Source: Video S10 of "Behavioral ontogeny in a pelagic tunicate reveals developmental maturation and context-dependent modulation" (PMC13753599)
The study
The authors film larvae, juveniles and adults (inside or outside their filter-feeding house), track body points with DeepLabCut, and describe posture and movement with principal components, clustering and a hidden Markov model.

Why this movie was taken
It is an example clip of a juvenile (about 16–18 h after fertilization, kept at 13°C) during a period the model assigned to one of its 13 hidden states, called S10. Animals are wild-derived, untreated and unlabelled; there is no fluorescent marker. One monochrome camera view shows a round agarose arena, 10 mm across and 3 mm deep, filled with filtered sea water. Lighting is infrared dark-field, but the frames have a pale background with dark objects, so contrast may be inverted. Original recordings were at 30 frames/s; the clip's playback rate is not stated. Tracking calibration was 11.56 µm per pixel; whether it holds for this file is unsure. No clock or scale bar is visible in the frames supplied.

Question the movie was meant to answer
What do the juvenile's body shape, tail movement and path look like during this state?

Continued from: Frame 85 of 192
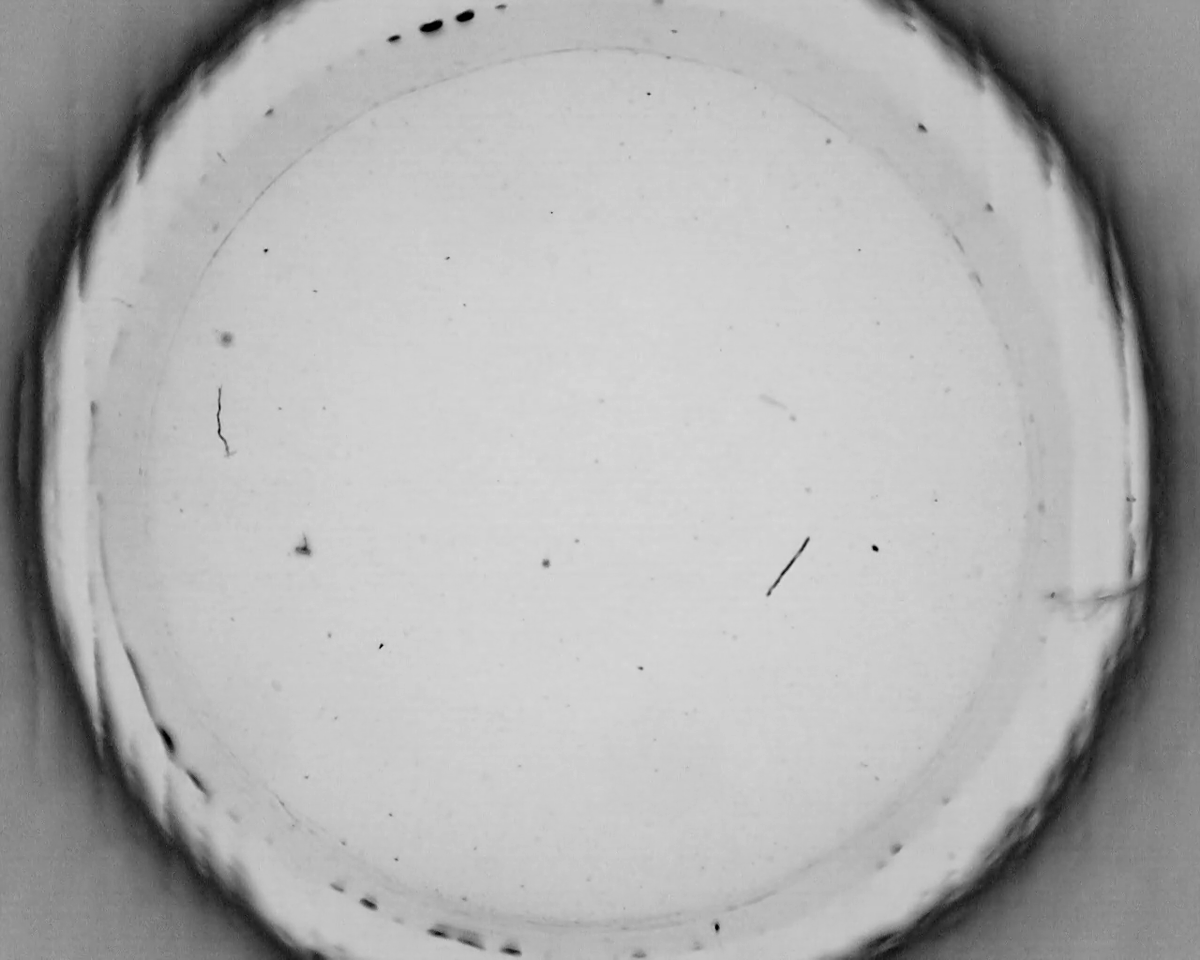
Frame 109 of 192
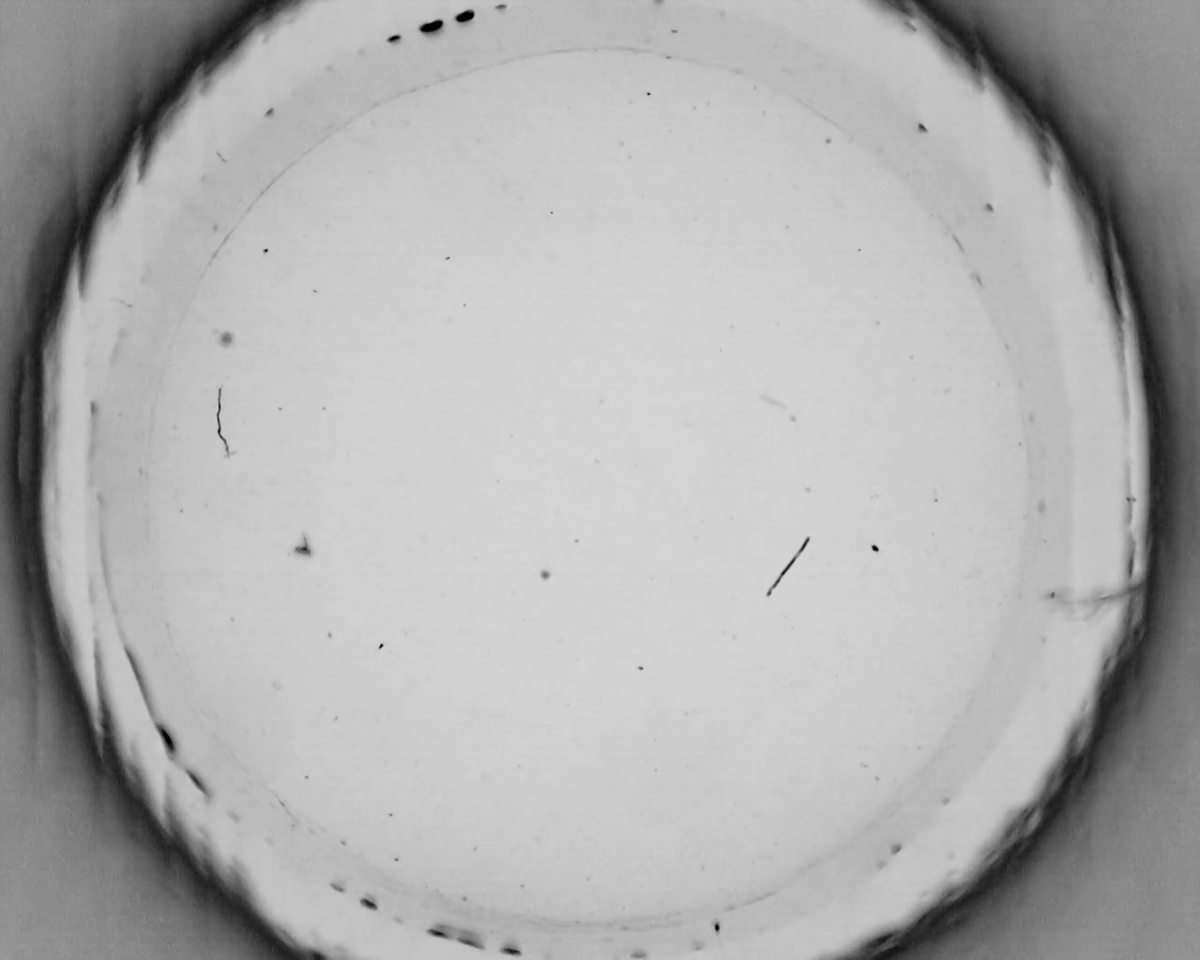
The juvenile beats its tail rhythmically and creeps forward trunk-first, with its long axis probably still near the line of view. The small patch behind the trunk, probably a tail bend or the tip seen nearly end-on, appears at frames 88–89, 92–93, 96–97, 101–102 and 106. It therefore recurs every four to five frames rather than staying out, and each time it moves away from the trunk and is lost within about a frame. Repeated contraction of the tail muscles explains this better than a slow tilt of the body.

The patch always appears on the same side because only one extreme of the cycle is exposed; the opposite bend is probably hidden behind or in front of the trunk. At 30 frames/s the apparent beat is six to seven per second, close to the 6.5 per second reported for one-day-old animals filtering in their house at 15°C (PMC10688231). A faster, undersampled beat would look the same.

The trunk pales when the patch is farthest out and darkens as it merges, so tail overlap, rocking of the body, or both change its darkness within each beat. It moves about its own diameter away from the patch, so the thrust is weak, or mostly along the line of view.

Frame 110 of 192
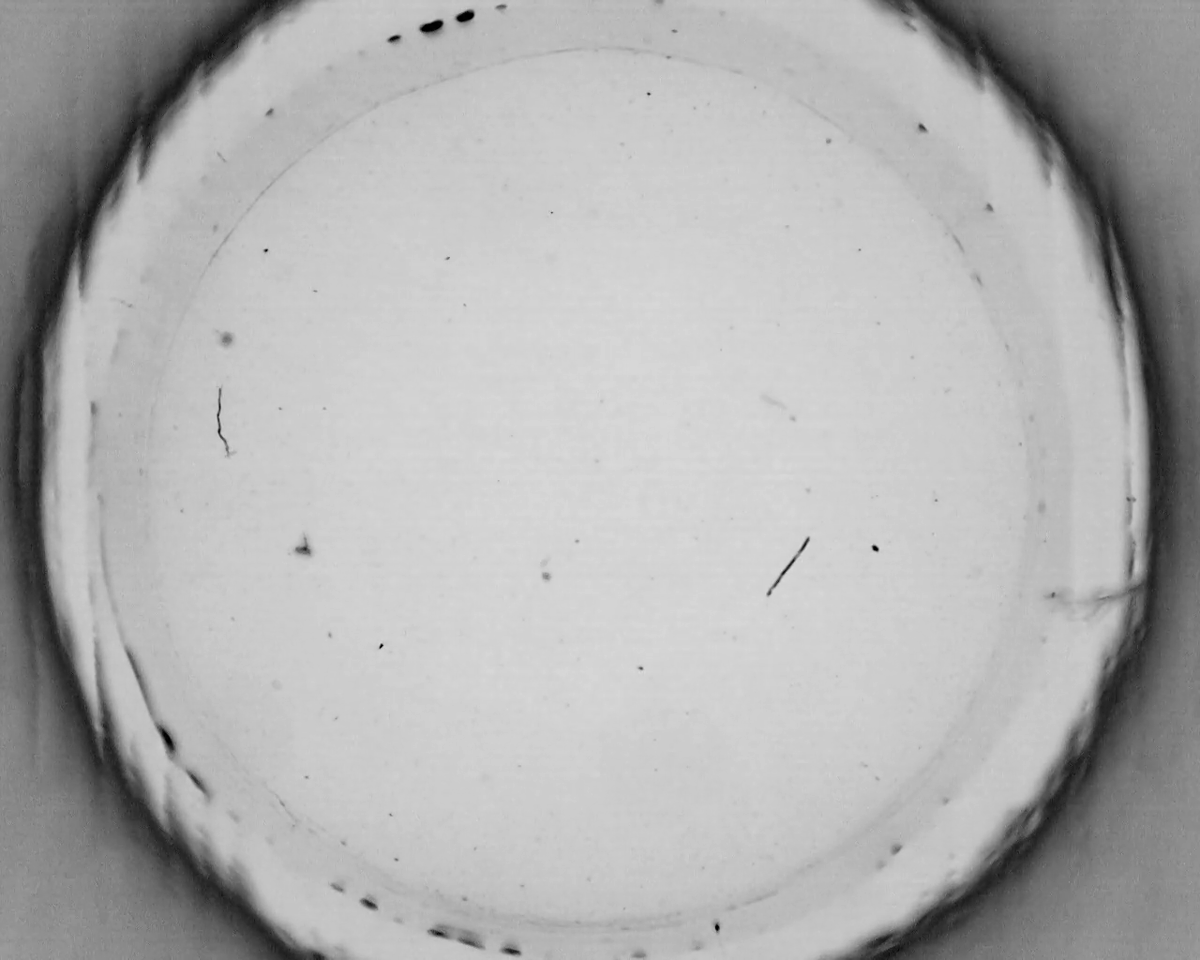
The juvenile's tail makes the next bend of its rhythmic beat while the trunk stays in place. In a single frame, the compact dark spot gives way to a paler trunk and a faint, slightly elongated patch beside it, probably a tail bend or the tip seen nearly end-on. The trunk moves by only a small fraction of its diameter.

The patch last appeared four frames earlier, so it returns on schedule. One muscle band is probably bending the notochord-stiffened tail out from behind or in front of the trunk once per cycle. A quick pitch or roll could also expose the tail, but would have to recur in step with the beat. The opposite bend is not seen, so alternation between the bands is inferred.

The trunk pales just as the patch appears, so its earlier darkening may partly have been the tail overlapping it along the line of view. With so little travel in this frame, any thrust is either weak or directed mostly along the line of view.

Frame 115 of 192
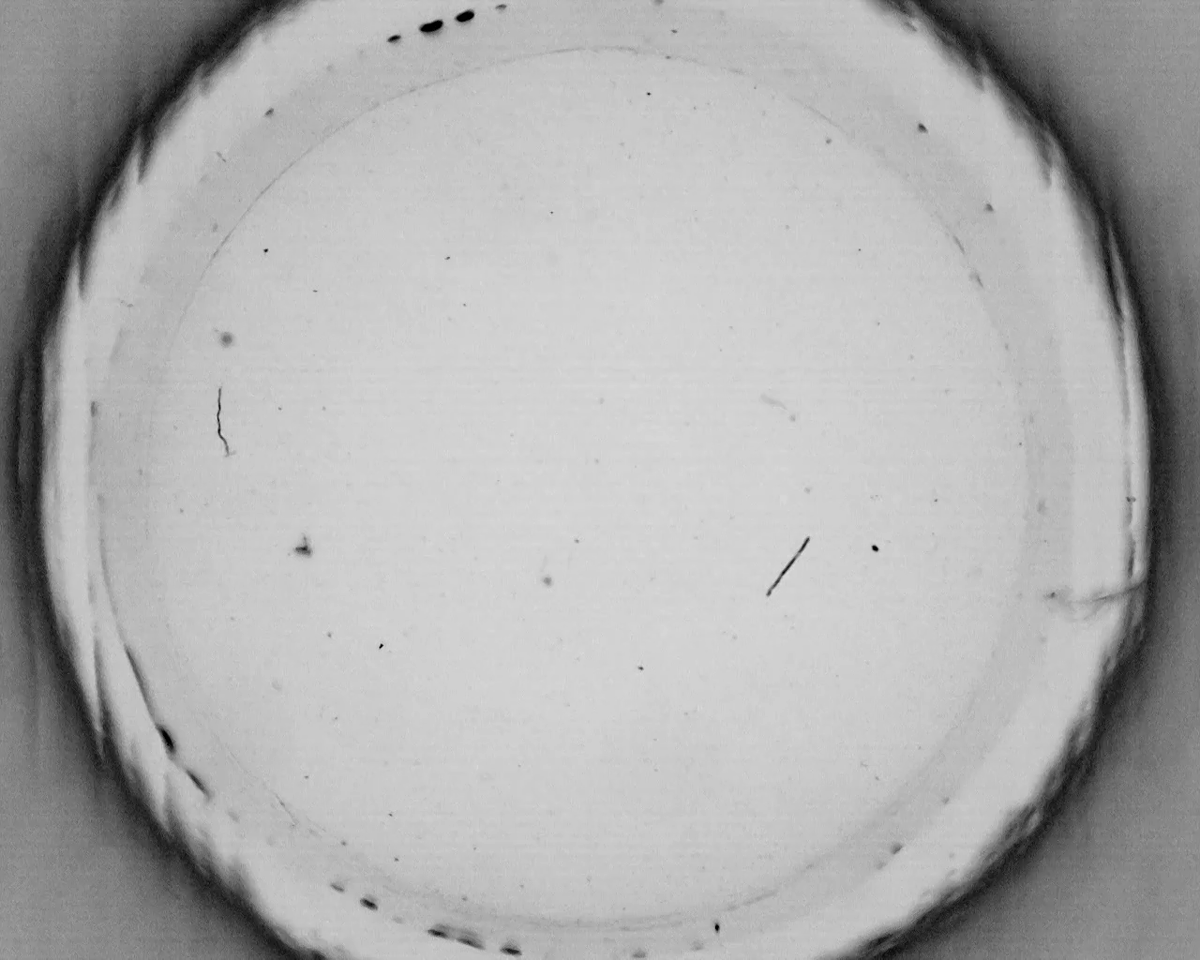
The juvenile keeps beating its tail at the same rhythm and creeping slowly forward. The patch beside the trunk, probably a tail bend or tip seen nearly end-on, is only a faint trace farther out at frame 111 and is then hard to find. At frame 115, five frames after its last clear appearance, a faint elongated streak shows on the same side. This is probably the next cycle's bend, now showing more of the tail's length but less sharply. The tail's flattened blade may be turned edge-on, out of focus, or smeared between exposures.

Such regular exposure fits repeated muscle-driven bends rather than a held curl or a single slow tilt of the body. No bend to the opposite side is resolved, so alternation between the muscle bands remains inferred here.

The trunk, still compact and round, shifts about half its diameter, away from where the patch lay. This step continues the slow drift of the preceding beats in the same direction, so weak trunk-first thrust fits it better than recoil alone; any stronger propulsion would have to be mostly along the line of view.

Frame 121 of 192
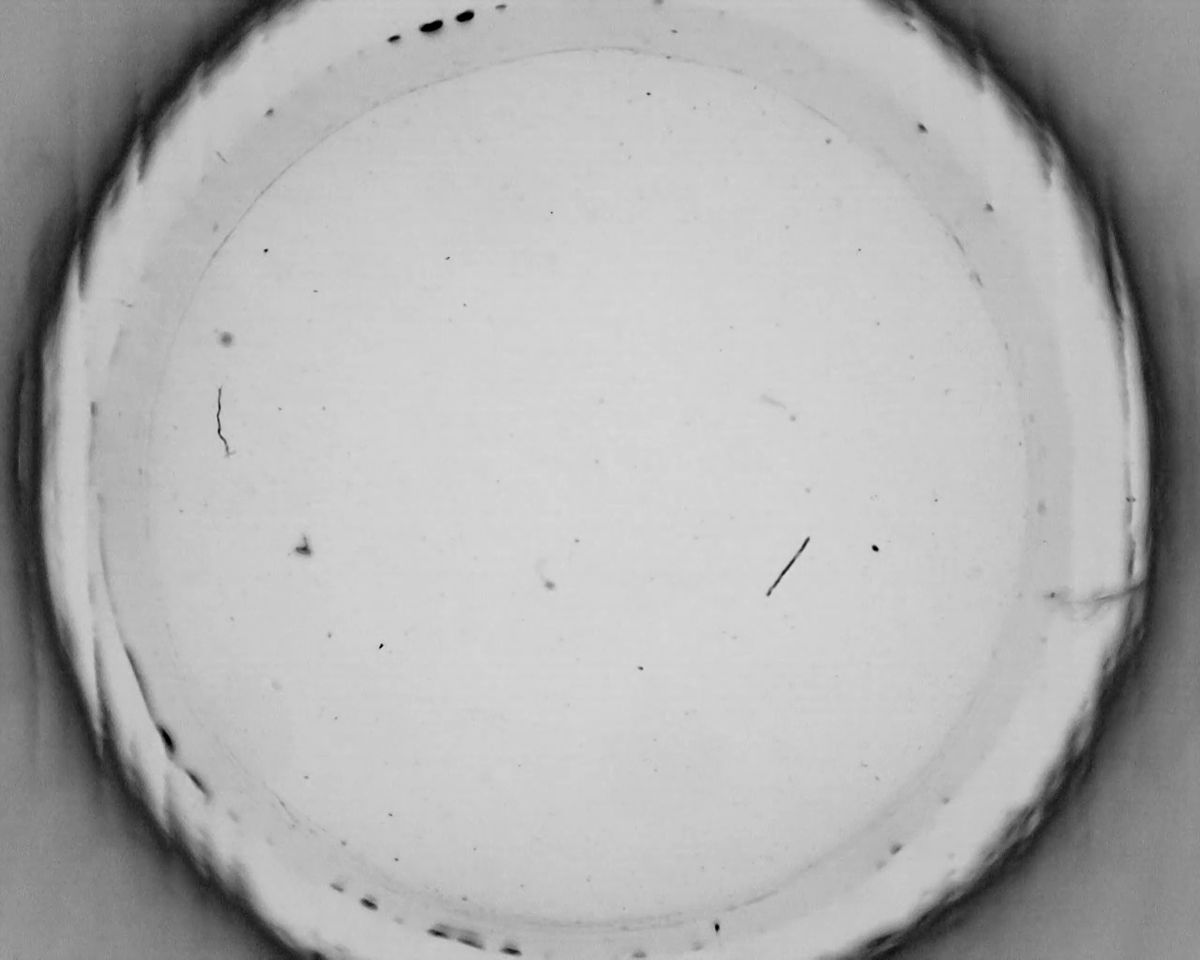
The juvenile continues its rhythmic tail beat, and more of the tail's length now comes into view. A faint streak follows the trunk at frame 116, weakens, then returns at frames 120–121 as a continuous arc hooking away from the trunk. That is again about five frames after the previous exposure, so the arc is probably one phase of a repeating beat rather than a curl being held. One muscle band shortening against the notochord would produce such a curve; the opposite bend is too faint to resolve here.

The trunk is darkest at frame 118, when least tail is visible beside it, and paler in the frames around it, consistent with the tail or body axis lining up with the view once per cycle. The arc's greater length suggests the body axis has tilted a little back toward the image plane.

The trunk shifts about half its diameter, away from the tail. It does so at the same slow pace as before, so this is probably weak but continuing trunk-first swimming rather than a single recoil.

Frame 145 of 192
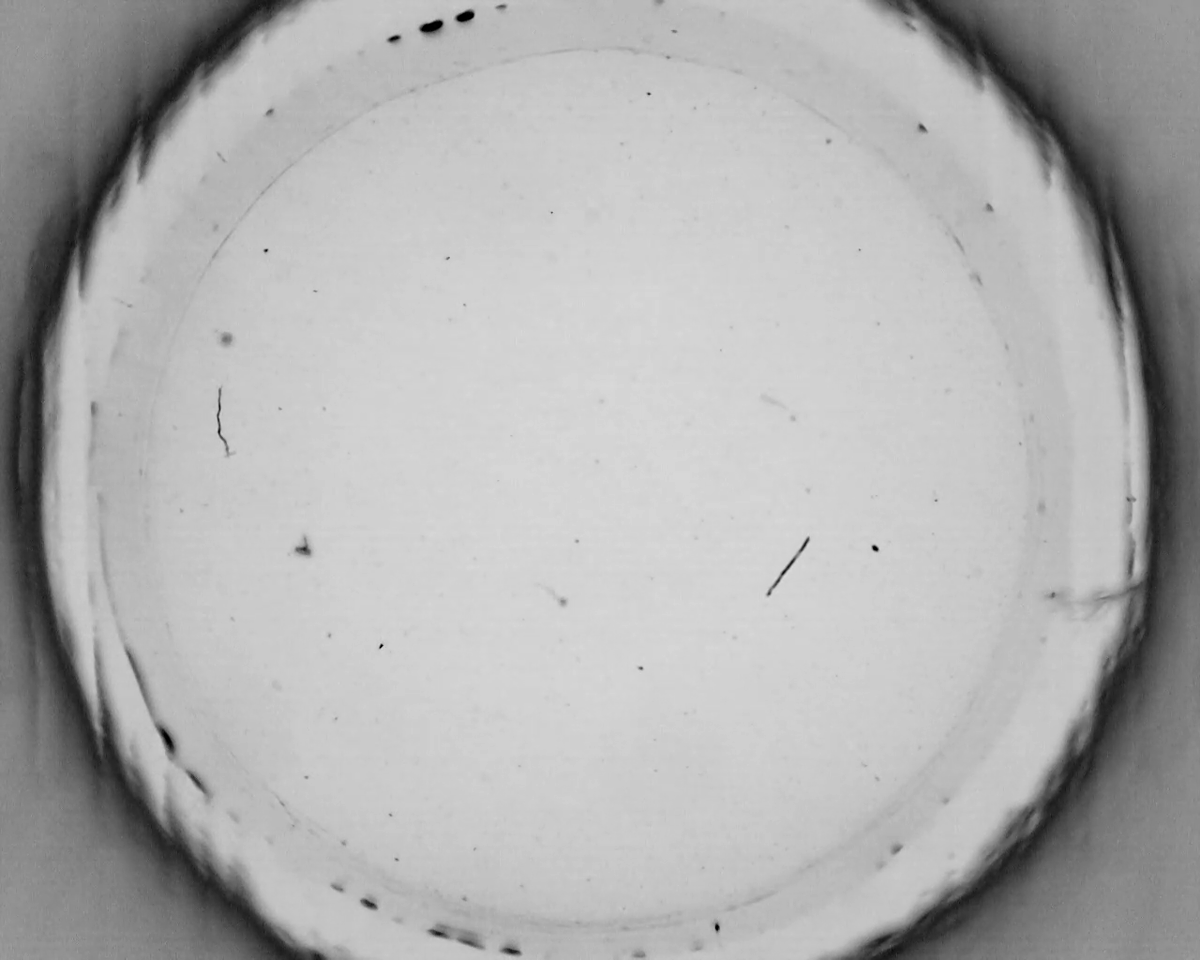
The juvenile swims slowly trunk-first with a rhythmic tail beat that is now seen almost side-on. The tail forms a C to the same side at frames 125, 129, 133, 137 and 141–142, once every four to five frames, and the curl is deepest at 133 and 137. Between these it straightens and arches the other way, clearly at 126–127 and more weakly at 134–136, 139–140 and 143–144. The two muscle bands are therefore probably contracting alternately, bending the tail more strongly to one side than the other. True left-right bias could cause that, but a tilted view of a symmetric beat could too.

In several cycles the middle of the tail bends to the new side before the tip follows, as expected of a wave that drives water backward. At 30 frames/s this apparent beat is about seven per second. Faster beats that skip whole cycles between frames cannot be excluded.

The trunk advances about half a body length over the interval at a fairly steady pace, rocking back and forth within each beat. Travel is about five times slower per frame than in the opening swim. Nearly the whole tail can be followed, so the body axis has probably tilted back toward the image plane. The path also bends away from its previous line, so the animal is turning gradually as it swims.

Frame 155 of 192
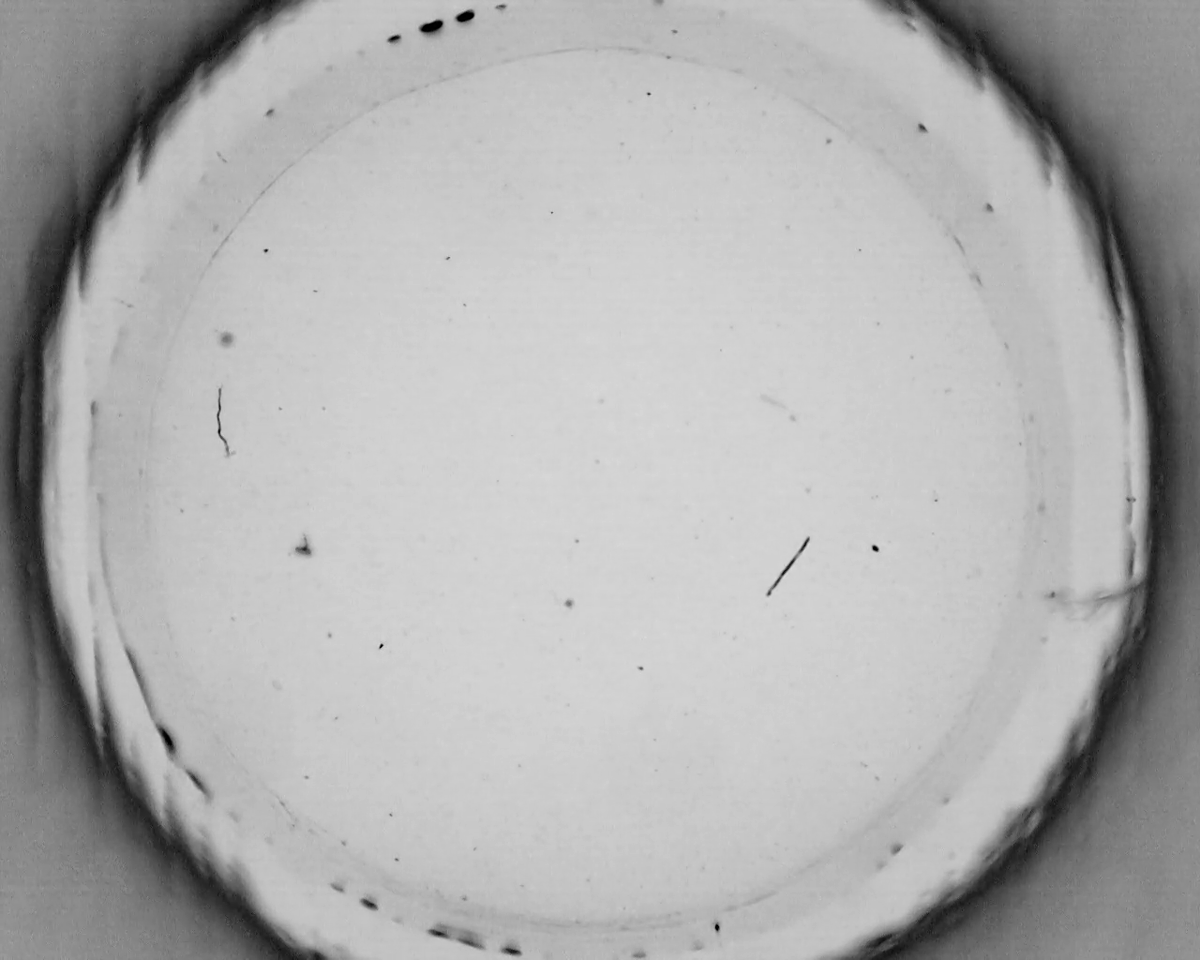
The juvenile keeps up its slow trunk-first swimming, while its tail becomes harder to see. The tail again curls to the same side at frame 146, at 150–151 and, faintly, at 155, so the beat continues at about one cycle every four to five frames. Between these the tail trails as a pale streak, slightly arched the other way around frames 148–149, which fits continued alternation of the two muscle bands.

The trunk moves on by somewhat less than its own diameter over these ten frames, close to its earlier pace. The motor rhythm and the thrust it yields have therefore not visibly changed. For an animal this small, water drag would stop it almost at once if beating ceased, so the continuing advance also argues that the muscles are still active.

The tail's fading is probably optical: the body may be pitching back toward the line of view, rolling so that the flattened tail blade is edge-on, or moving out of focus. The trunk ends compact and slightly darker, consistent with a more end-on body. How much of the swimming is vertical cannot be told from this view.

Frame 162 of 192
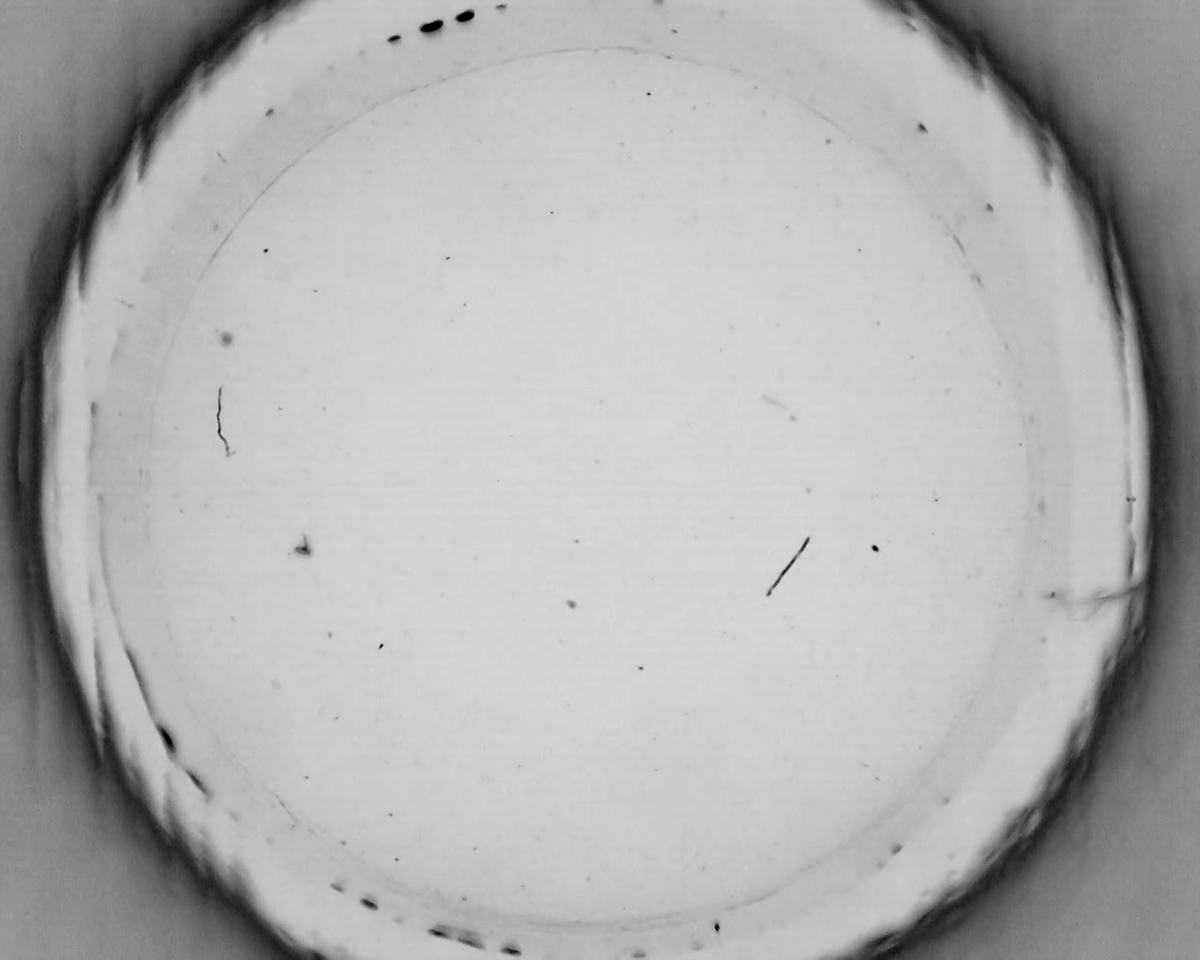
The juvenile keeps creeping forward, its tail probably still beating rhythmically with the long axis close to the line of view. A faint patch stands beside the trunk at frame 156 and a smaller, more distinct one at frame 160, each probably a tail bend or the tip seen nearly end-on. In the intervening frames there is only a weak streak, and by frame 161 the patch is no longer separate. The spacing of about four frames matches the beat seen when the tail was in view, so these are probably successive strokes rather than isolated flicks. No bend to the opposite side is resolved, so alternation between the muscle bands is inferred from the earlier, clearer beats.

The trunk jitters by a few tenths of its diameter from frame to frame, probably in recoil against the tail, while making net progress of less than half its diameter away from it. The trunk goes from round to slightly elongated by frames 161–162, so the body may have tilted a little, or the tail base may now overlap it. Sustained thrust is weak in this plane; any stronger part would be along the line of view.

